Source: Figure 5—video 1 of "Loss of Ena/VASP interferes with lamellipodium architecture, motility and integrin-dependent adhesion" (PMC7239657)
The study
The authors use CRISPR/Cas9 to remove the three Ena/VASP family proteins (Evl, VASP and Mena), which are actin polymerases, from mouse cell lines, and test what these proteins do in cell protrusion, migration and adhesion.

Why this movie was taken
It goes with the kymograph measurements of the lamellipodium, the flat sheet-like protrusion of a migrating cell. Three panels are stacked, each labelled: top, B16-F1 (wild-type mouse melanoma cells); middle, EVM-KO (B16-F1 cells lacking Evl, VASP and Mena); bottom, 'VASP rescue' (EVM-KO cells given EGFP-tagged VASP; the label is the authors' name for the condition). Cells migrate randomly on laminin-coated glass. Imaging is phase contrast with a 40x objective, so there is no fluorescent marker in the picture and grey levels do not report any protein. The methods give 5 s between frames for such recordings. The printed clock (min:s) runs from 00:00 to 08:15. Scale bar 15 µm.

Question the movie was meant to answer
How do the cell edge and the position of the cell change over time in each of the three conditions, and do the conditions differ?

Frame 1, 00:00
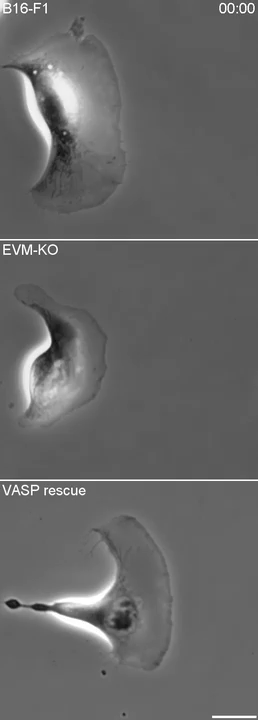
Each panel holds one melanoma cell crawling on laminin, driven by a lamellipodium, a thin sheet packed with actin filaments. From other work, Rac-activated WAVE complex drives Arp2/3 to branch new filaments at the front; their growing ends push the membrane outward, while integrin adhesions supply grip and myosin helps pull the rear along. Ena/VASP proteins sit at the lamellipodium tip, where they speed filament elongation and hinder capping. Removing all three tests how much protrusion and cell advance depend on them, and adding back VASP tests whether one member suffices.

All three cells are already polarised, so loss of Ena/VASP has not abolished front-rear organisation or a spread front. The B16-F1 cell carries a broad, thin crescent ahead of a thick cell body, whose strong phase halo marks its height at the concave rear. The EVM-KO cell is smaller, with a narrower sheet, a slightly angular front and a lobe extending from one flank. The VASP-rescue cell has a wide, smoothly curved fan and a beaded tail, probably a rear still attached and being drawn out as the body moves forward. These are single cells, so size and shape may reflect individual variation, and one frame cannot reveal protrusion speed.

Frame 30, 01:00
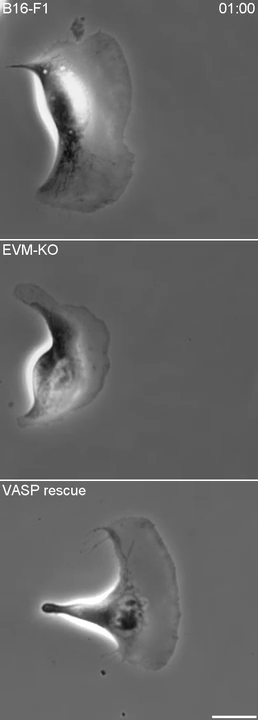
The B16-F1 and VASP-rescue cells are translocating faster than the knockout. Over this minute the B16-F1 front gains about 3.5–4 µm along its upper lobe and 2.5 µm along the other, and the rescue front about 2.5 µm, against about 1 µm for EVM-KO, whose sheet persists but creeps. That fits slower net filament elongation at the tip without Ena/VASP, although faster retrograde flow or weaker grip could also slow the edge, and phase contrast cannot separate these.

In B16-F1, the concave rear advances 2–3 µm, about as far as the front on average, so adhesion release and contraction keep pace with protrusion. A notch deepens between the two lobes because the edge there gains only about 1 µm. Protrusion is thus locally uneven; net assembly has nearly stalled in one stretch, for a reason the picture does not report.

The rescue cell reels in its tail: the tip moves forward about 12 µm, far more than the front, and the beads merge into one knob. The last rear attachments have probably yielded to tension and myosin contraction, supporting the earlier reading of a stretched, anchored rear. Thin retraction fibres still hold one trailing corner.

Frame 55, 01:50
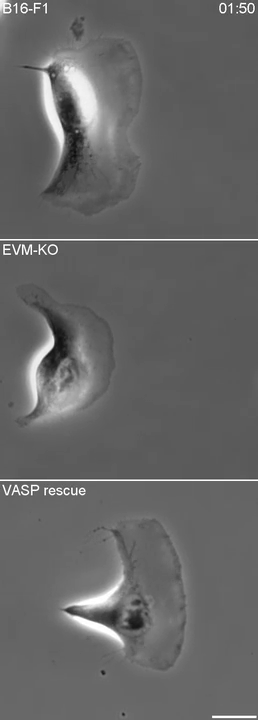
The B16-F1 lamellipodium is no longer protruding as one unit. Its larger lobe advances roughly 3–4 µm and the other about 2 µm, while the notch between them creeps only about 1 µm, most of it in the last 15 s. Actin assembly has probably been low there, or retrograde flow or tension across the gap has been cancelling it; phase contrast cannot tell which. The rear still follows, drawing its thin tail forward.

The EVM-KO front moves nearly 2 µm and becomes rounder, so Arp2/3-built protrusion evidently continues without Ena/VASP. One trailing corner stays nearly fixed while the flank lobe slims, which suggests the rear is still gripping the laminin.

The VASP-rescue front gains about 2–2.5 µm, so its lead over the knockout is much smaller than in the first minute and should not be read as a steady speed difference. Its tail keeps retracting by about 7–8 µm, faster than the front moves, and the knob tapers to a point, consistent with continued myosin-driven recoil of a mostly released rear.

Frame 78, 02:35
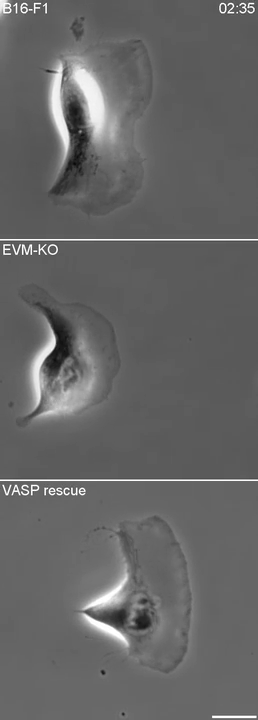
The B16-F1 cell has restarted its stalled stretch of front. The notch begins moving at once and advances about 2–2.5 µm, while the larger lobe gains about 3.5 µm. The part of the smaller lobe next to the notch now slows to about 1 µm or less, so the local shortfall in net protrusion, whether from weak assembly, retrograde flow or tension, has begun to move along the edge. The rear keeps pace: its thin tail shortens as the tip retracts about 7 µm in spurts, as expected if adhesions yield one after another.

The EVM-KO front still gains about 1.5 µm, but its trailing corner and flank lobe hardly move. The body pulls away from the corner, drawing it into a thin stalk, so rear release now lags protrusion. This could reflect strong grip or low pulling force, and one cell cannot tie it to Ena/VASP loss.

The VASP-rescue front and body both advance about 2 µm, again only a little ahead of the knockout. Its tail retracts about 6 µm to a short cone trailing a fine thread, probably a retraction fibre still attached to laminin.

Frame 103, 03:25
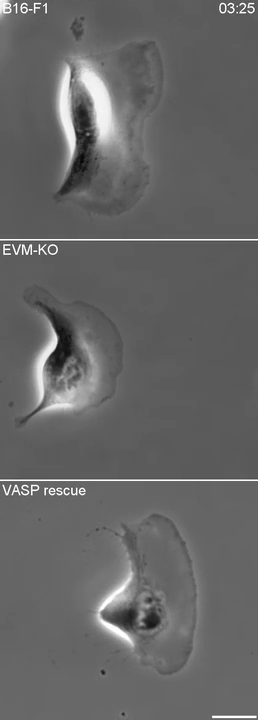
The B16-F1 cell is restoring a more even front. Its former notch advances about 3 µm, mostly after a slow first 15 s, and its larger lobe about 3.5 µm, while the smaller lobe gains only about 2 µm and its stretch beside the notch about 1 µm or less. The shortfall in net protrusion has therefore shifted along the edge, as expected if assembly, retrograde flow and tension are balanced locally. Dark patches appear behind the larger lobe's edge, probably ruffles or thicker, actin-rich folds. The rear follows by 2–3 µm, and its thin tail shrinks to a remnant and disappears, consistent with release of its last attachment.

The EVM-KO front gains only about 1.3 µm. Its trailing corner stays put as the body moves on, stretching the stalk longer and thinner, so grip there still resists the pull.

The VASP-rescue front advances nearly 2 µm, modestly ahead of the knockout, but its rear cone retracts about 5 µm and blunts, shortening the cell. Thus rear recovery, more than edge speed, separates these two cells here; that may reflect their different adhesion states rather than VASP itself.

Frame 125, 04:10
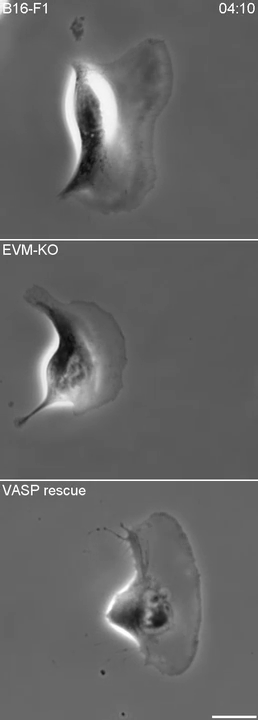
The B16-F1 cell is still crawling as a coordinated unit and continues to even out its front. Its larger lobe and former notch advance steadily by about 3–3.5 µm, while the smaller lobe gains just over 2 µm. The notch has nearly drawn level with that smaller lobe, so the local deficit in net protrusion is being made up. The rear follows by about 2 µm without its earlier spurts, probably because the tail's last strong attachment has already gone.

The EVM-KO front gains only about 1 µm. Its body moves forward by a similar amount, but the trailing corner and flank lobe remain anchored, keeping the stalk stretched. Rear grip could therefore be holding back this slow cell, alongside any weakness in actin elongation.

The VASP-rescue front advances nearly 2 µm, between the other two cells. Its rear cone retracts about 3 µm, slower than before, as expected once most of the tail tension is spent. One trailing corner remains held by retraction fibres, and dark strands extend from it toward the body, probably folds or bundles under tension.

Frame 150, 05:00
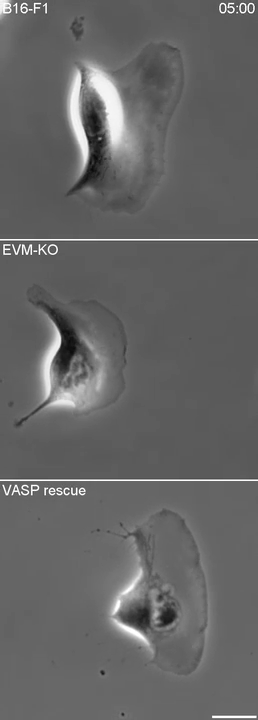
The middle of the EVM-KO front has stalled: the central leading edge gains essentially nothing, while both flanks of the same sheet still gain about 0.5–1.5 µm and the other two cells keep crawling. A dark crest builds along just the stalled stretch, probably membrane and actin folding up instead of advancing. The body still creeps forward by roughly 1 µm behind this edge, so the sheet shortens, and the pinned trailing corner leaves the stalk thinner. Because the flanks keep going, a local shortfall fits better than the whole cell being held back: net assembly at the tip is probably only matching retrograde flow there, or new edge is failing to grip. A pause in one cell cannot separate these or be assigned to Ena/VASP loss, since the wild-type cell has stalled locally too.

The B16-F1 front advances about 3–4.5 µm, fastest in the former notch, which has now merged with the smaller lobe as one nearly straight stretch. The local shortfall there is thus made up, although the larger lobe still leads. The rear follows smoothly by about 2 µm.

The VASP-rescue front and rear cone both advance steadily by about 2 µm, so rear recoil has given way to whole-cell translocation, with one corner still tethered by retraction fibres.

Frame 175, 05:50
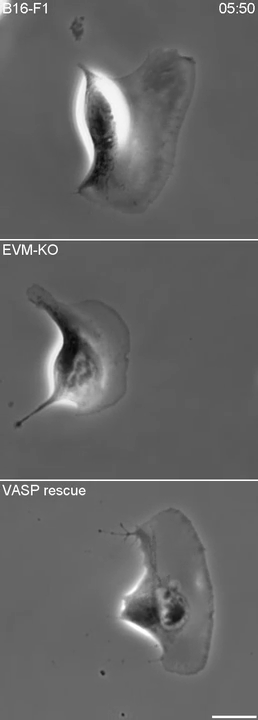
The EVM-KO cell starts to creep again: its front gains about 1 µm, including the stretch that had stalled, and the body follows by a similar amount. Its edge was therefore paused, not arrested, and net assembly can still slightly exceed retrograde flow without Ena/VASP. The trailing corner and flank lobe remain fixed, so rear grip may still contribute to the slow advance.

The B16-F1 larger lobe moves steadily by nearly 4 µm, the former notch slightly faster at 4–4.5 µm, and the remaining front about 3 µm, so the once-stalled stretch is now catching up. A dark crest builds at the larger lobe's outer corner and persists, probably a ruffle where protruding membrane lifts off the laminin instead of gaining grip. The main rear edge advances about 2 µm, while its pointed trailing corner on the opposite flank retracts nearly 4 µm and becomes blunter, consistent with weakening attachment there.

The VASP-rescue front gains about 2 µm and its rear cone about 2.5–3 µm, so the body shortens slightly again. The retraction fibres still tether one corner, yet they do not stop the cell, unlike a strong anchor.

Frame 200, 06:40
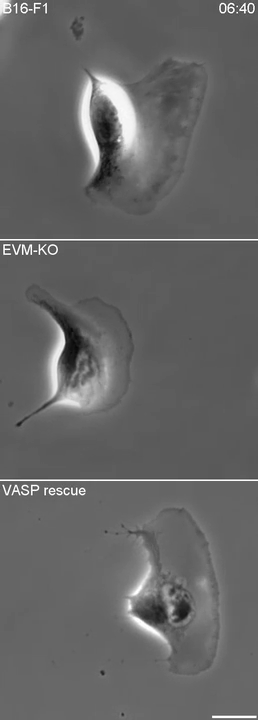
The B16-F1 cell is reshaping its front as it crawls. Its whole forward edge now advances nearly evenly, about 4–4.5 µm, because the smaller lobe has sped up to match the larger. At the same time the larger lobe's outer flank draws inward by 3–4 µm, so protrusion is concentrating on the forward-facing edge. The crest at that corner flattens after about 25 s, as expected of a transient ruffle that failed to build lasting protrusion. The rear edge follows by only about 1.5 µm, so the cell lengthens; its corner on the larger lobe's side is stretched into a thin spike, probably a remaining attachment under tension.

The EVM-KO front and body each creep about 1 µm, and the edge turns scalloped, suggesting uneven net assembly along it. The trailing corner and flank lobe stay fixed.

The VASP-rescue front gains about 2 µm and its rear cone about 2.5 µm. Its retraction-fibre tips now slide forward by about 2 µm, so they are giving way gradually under tension, which supports the reading of a weak tether.

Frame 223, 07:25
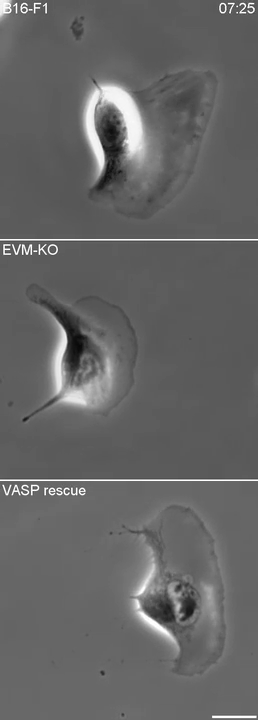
The EVM-KO cell's trailing corner is finally yielding. After staying put for minutes, its tip slides forward by nearly 3 µm, mostly after the first 20 s, and the stalk shortens, probably because adhesions there fail under accumulated tension. Front and body each gain about 1.5 µm, a little more than before, although the flank lobe stays anchored. Easier rear release may help, but the change is too small and the cell still too slow to conclude that grip was the main limit.

The B16-F1 front advances about 3.5–4 µm along its whole length while the larger lobe's outer flank draws in by another 4–5 µm. Its rear edge gains only 1–2 µm, so the lamella keeps deepening. Dark streaks sharpen along that flank, probably folds or actin bundles under tension as it is pulled in. Small dark flecks appear behind the front, possibly early ruffles. Its rear spike retracts 3–4 µm and thins, so that attachment is giving way too.

The VASP-rescue front gains about 2 µm, and its rear cone and retraction fibres follow by about the same, keeping its shape nearly steady.

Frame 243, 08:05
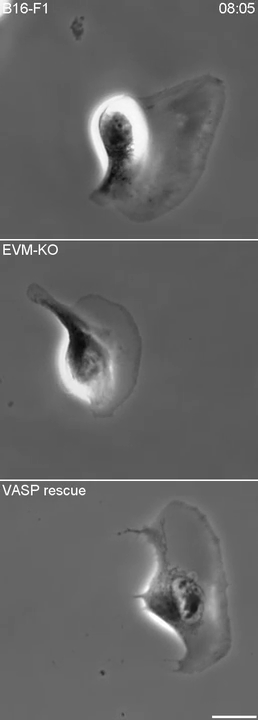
The EVM-KO cell loses its trailing anchor. The stalk's tip first slides about 4 µm over 15 s, then jumps roughly 5 µm in the next 5 s as the stalk kinks, and the shortened, blunted remnant is absorbed into the body by 08:00. Such acceleration suggests the remaining adhesions failed together, letting stored tension and myosin contraction recoil the tail; the kink fits a stalk gone slack. Yet the front keeps creeping, gaining only about 1.5 µm without speeding up. That argues against this corner being the main brake, although the flank lobe stays anchored and the time since release is short.

The B16-F1 cell also reels in its rear spike, mostly between 07:30 and 07:40. Its front gains about 3.5 µm, while the outer flank draws in about 3–4 µm, sharpening the front corner into a dark-tipped point. Pale rounded spots sit behind the edge, possibly macropinosomes or folds left by ruffles.

The VASP-rescue front and rear cone both advance nearly 2 µm, and its retraction fibres follow by 2–3 µm, so it still translocates as a coordinated unit.

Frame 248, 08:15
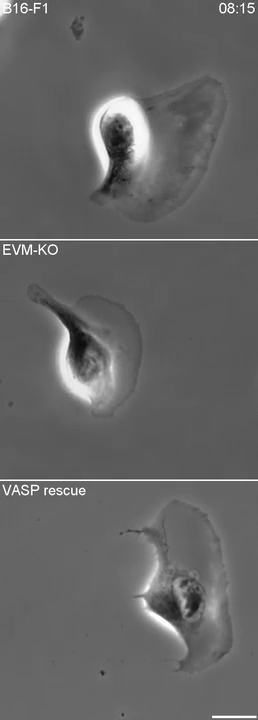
All three cells keep crawling. Over these last 10 s the B16-F1 front gains about 1 µm, while the VASP-rescue and EVM-KO fronts each gain about 0.3 µm, near the limit of measurement, so the last two cannot be ranked here. The knockout does not surge after losing its trailing corner, which mildly supports the view that this anchor was not its main brake, although its flank lobe still grips the laminin. A dark streak sharpens inward from the B16-F1 front, possibly a small fold or actin bundle.

Over the whole movie, the fronts advance about 32 µm in B16-F1 (27–36 µm along its edge), 12 µm in EVM-KO and 20 µm in the rescue. The knockout thus still protrudes, presumably through Arp2/3-driven assembly, but slowly, and the VASP-expressing cell lies in between. This is consistent with Ena/VASP speeding net edge advance and with partial rescue by VASP. However, one cell per condition cannot establish that, nor separate filament elongation from retrograde flow or adhesion.

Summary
Each cell crawls by balancing assembly at its lamellipodium against retrograde flow, grip and rear release. From other work, WAVE and Arp2/3 branch the filaments, and Ena/VASP speeds their elongation.

All three cells stay polarised from 00:00 to 08:15. B16-F1 has a notch in its front by 01:00, which restarts from about 01:50 and has merged with the smaller lobe by 05:00; the slow parts of the edge then speed up to match the larger lobe. Its front narrows into a point as the outer flank draws in (06:40–08:05). Its rear keeps pace until about 03:25, then lags. By 08:15 the front has advanced 27–36 µm but the body only about 20 µm, so the cell lengthens.

EVM-KO keeps a thin sheet but creeps. The middle of its front stalls between about 04:10 and 05:00 while the flanks go on, and it resumes by 05:50. Its trailing corner becomes a stretched stalk that starts to slip by 07:25 and is gone by 08:00. The rescue cell reels in its long tail by about 04:10, then moves as a nearly steady unit.

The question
The movie answers this partly. It clearly shows three different fronts: from 00:00 to 08:15 they advance about 32 µm in B16-F1, 12 µm in EVM-KO and 20 µm in the rescue, or roughly 4, 1.5 and 2.4 µm/min. The rescue front is steady. The B16-F1 front averages only 2.6 µm/min for the first three minutes, no faster than the rescue, because of its notch and slow smaller lobe, and reaches about 5 µm/min later. The bodies advance roughly 20, 11 and 24 µm, so the rescue body keeps up with B16-F1 although its edge is slower overall; recoil of its long tail may help. Frames 00:00, 05:00 and 08:15 show this best.

This fits slower protrusion without Ena/VASP and partial recovery with VASP. In later work, protrusion rates in many cells were also lower in EVM-KO than in wild type [PMC13582894]. Here, one cell per condition cannot establish the effect, and starting sizes and tails differ. Edge position alone cannot separate polymerisation from retrograde flow or adhesion.

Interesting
1. After about 03:25 the B16-F1 front outruns its body, leaving a lamella that is much deeper at 08:15 than at 00:00. Protrusion may exceed the pull on the body. I am confident of the lengthening but not its cause. Test: track nucleus and edge in many cells, with traction force microscopy and mild myosin inhibition.

2. The EVM-KO trailing corner holds for about seven minutes, then lets go, yet the front does not surge. The flank lobe drifts early and is nearly fixed from 05:00. The corner was probably not the main brake, but only seconds of follow-up remain, and slow release may be peculiar to this cell. Test: cut trailing stalks by laser and follow edge speed, and image paxillin turnover in many cells of each genotype.

3. The B16-F1 notch and the middle of the EVM-KO front each stall and recover within a minute or two while neighbouring edge advances, suggesting that net protrusion is set locally, with or without Ena/VASP. I am fairly sure of the stalls; their mechanism is a guess. Test: image labelled actin and VASP or WAVE at the edge, and use speckle microscopy to separate assembly from flow.

